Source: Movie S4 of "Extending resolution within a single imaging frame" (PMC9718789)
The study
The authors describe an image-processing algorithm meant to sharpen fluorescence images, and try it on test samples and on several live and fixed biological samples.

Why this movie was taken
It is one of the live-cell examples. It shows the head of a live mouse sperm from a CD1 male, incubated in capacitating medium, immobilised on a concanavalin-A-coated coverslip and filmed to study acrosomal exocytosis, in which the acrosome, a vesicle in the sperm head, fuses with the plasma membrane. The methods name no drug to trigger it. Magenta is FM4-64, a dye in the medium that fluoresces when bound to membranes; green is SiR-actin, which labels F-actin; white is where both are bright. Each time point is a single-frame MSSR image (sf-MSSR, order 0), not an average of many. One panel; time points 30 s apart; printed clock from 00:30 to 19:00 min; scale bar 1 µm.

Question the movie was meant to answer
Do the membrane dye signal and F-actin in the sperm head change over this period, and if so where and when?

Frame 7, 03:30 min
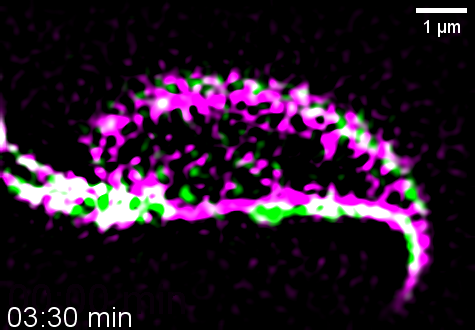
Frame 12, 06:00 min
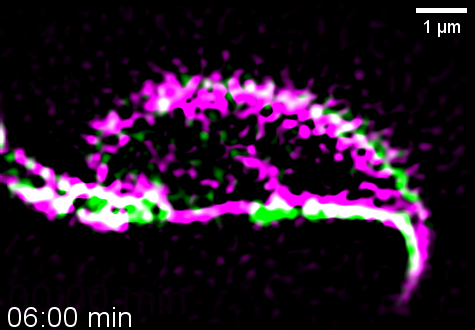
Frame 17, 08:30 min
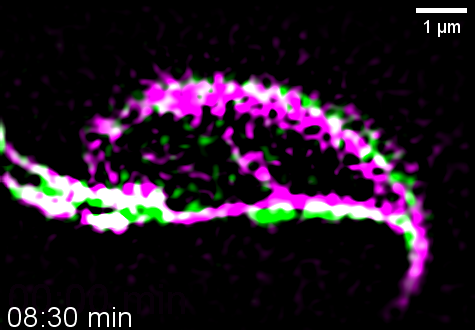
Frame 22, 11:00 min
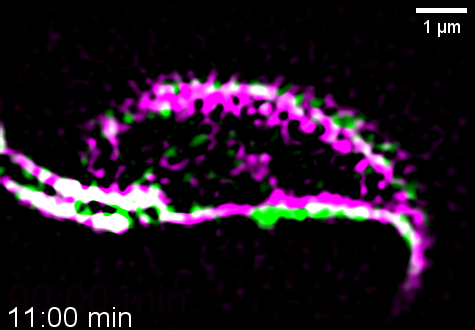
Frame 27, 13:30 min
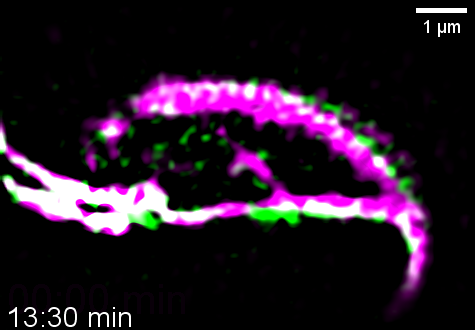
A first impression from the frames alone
An oblique membrane strand appears with the dye step and points at the rear end of the dorsal acrosomal band. Seen: a strand rooted at one place on the ventral edge recurs from 03:30 to the end and is clearest at 06:00, 07:00, 13:30, 16:30, 17:30 and 18:00. At 13:30 and 16:30, when FM4-64 noise is low, it remains. The ventral dye layer is thicker on its hook side. Extended along its own direction, it points roughly to where the dorsal band stops abruptly. Inference: strand and band end could be two visible parts of one boundary crossing the flat face of the head, such as the acrosome's rear margin or equatorial segment. Only the ventral half is visible, so that half may lie in focus or be folded. The background and question do not mention it.

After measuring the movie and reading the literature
A slanting membrane line across the sperm head
In the one mouse sperm filmed, a fixed slanting line of membrane dye, with a faint F-actin line beside it, crosses the lower half of the head; it is real, was already faintly there before the large dye jump, and may mark the known boundary at the rear of the acrosome, which was not tested.

Everything here comes from one sperm. The tests that would identify the structure, an equatorial marker, a z-stack, electron microscopy or a second cell, could not be run. The one geometric test that could be run went against the first reader.

A mouse sperm head is flat and hooked, with the acrosome along its convex edge. A magenta strand leaves the straight ventral edge near mid-head and climbs obliquely toward the dorsal side. It is not noise. It exceeds every parallel test line in 32 of 32 frames from 03:30 on, both in Movie S4 and in Movie S6, the 100-image average of the same cell. Movies S5 and S7 do not include this region.

The strand does not first appear with the dye step. In S6 it is already detectable in four of four frames from 01:30 to 03:00, at the same angle and, after correcting a shift of the cell, the same place. It is missing in the first two frames. At 03:30 it brightens 4.7-fold, but a patch behind it brightens 3.9-fold, so that jump is largely head-wide. Over the next 2.5 minutes the strand goes on rising while the patch dims.

The strand also does not point to the rear end of the dorsal band. A straight fit meets the band 0.8-1.1 µm closer to the hook. A curved boundary is possible.

The reader missed a faint F-actin line parallel to the strand, about 0.15 µm behind it, above all test lines in 32 of 32 S6 frames and 27 of 32 S4 frames from 03:30. Before that only 3 of 6 and 2 of 6 pass. The channels agree within 0.7 px at two landmarks but differ by 2.5 px at the hook and more along the ventral edge, so the exact spacing is uncertain.

My best reading, at about 60%, is the boundary at the rear of the acrosome. It fits a head pattern called the septum, reported for actin regulators in mouse sperm, and actin reported in the equatorial and post-acrosomal segments of reacted sperm. Against it, the PAK4 septum pattern goes with intact acrosomes, while this strand is brightest after the step. A fold or retained membrane on that boundary is the main rival.

The source paper pictures the strand in Fig. 9b and Figs. S33-S34 but the text read does not name it, and the S33c cartoon omits it. The paper on live sperm actin that it cites could not be opened and may already describe the actin line. I rate this a real structure, probably familiar, seen once.

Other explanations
1. Membrane fold or retained membrane collecting there after exocytosis, about 23%. For: the strand brightens alone from frame 7 to 12; it is wide with a blunt upper end. Against: a faint line is already there at 01:30-03:00. Compatible with the best explanation. Untested.
2. Perinuclear theca, ventral spur or nuclear ridge shaping the membrane, about 10%. For: such parts exist in falciform heads (text only). Against: position not compared; no reason known for both dyes to mark it. Untested.
3. Only a change in dye level, focus or signal revealing an existing line, about 5% as the whole story. For: the patch rises x3.9 at frame 7, flagellum 81 to 148, background rises, and the cell shifts about 3 px then. Against: the later rise of the strand alone. It probably explains most of the frame-7 jump.
4. Noise or MSSR artefact, about 2%. For: S4 shows beads, and S6 has fringes beside bright edges. Against: 32/32 frames in both movies, though both use MSSR and raw images were not available.

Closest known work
Nearest opened: PMC9142561 (passages). Mouse sperm; PAK4 and phospho-SSH1, regulators of actin, show a 'septum' pattern in the head. Same: a named head structure linked to actin control. Differs: antibody staining of regulators, no membrane dye, no live line; its figures could not be viewed, so sameness of position is inferred; PAK4 septum goes with intact acrosomes.
PMC5036054 (passages): mouse sperm; CD46 and integrin move to the equatorial segment, actin in equatorial and post-acrosomal segments after reaction. Differs: fixed cells, no FM4-64.
PMC11560130 (passages): FM4-64 rises in the mouse sperm head after exocytosis. Differs: midpiece focus; no strand in the passages read.
PMC8347300: head anatomy. PMC6801368: IZUMO1 relocates to the equatorial segment.
Not opened: Romarowski 2018 J Cell Sci (the paper's supplementary ref. 31); the id I guessed returned nothing. It may already describe the actin line.
Left as possibly new: only the live FM4-64 line with an offset actin line and its time course, in one cell.

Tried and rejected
First appearance at the step: rejected, 4/4 S6 frames from 3 to 6 already show it. Straight alignment with the rear end of the dorsal band: rejected. Alignment of the actin line with the bright actin spot at (161,107): rejected, misses by about 20 px. Noise: rejected, 32/32 frames in S4 and S6. Plain bleed-through as source of the actin line: unlikely given the 8 px offset, but local channel offsets up to 2.5 px at the hook and 6 px at the ventral edge limit how exact the offset is. Actin line missed in 5/32 S4 frames and only 3/6 early S6 frames pass. My first green contrast was centred on the red ridge and missed the line. Fold changes after frame 7 are lower bounds where the display saturates.

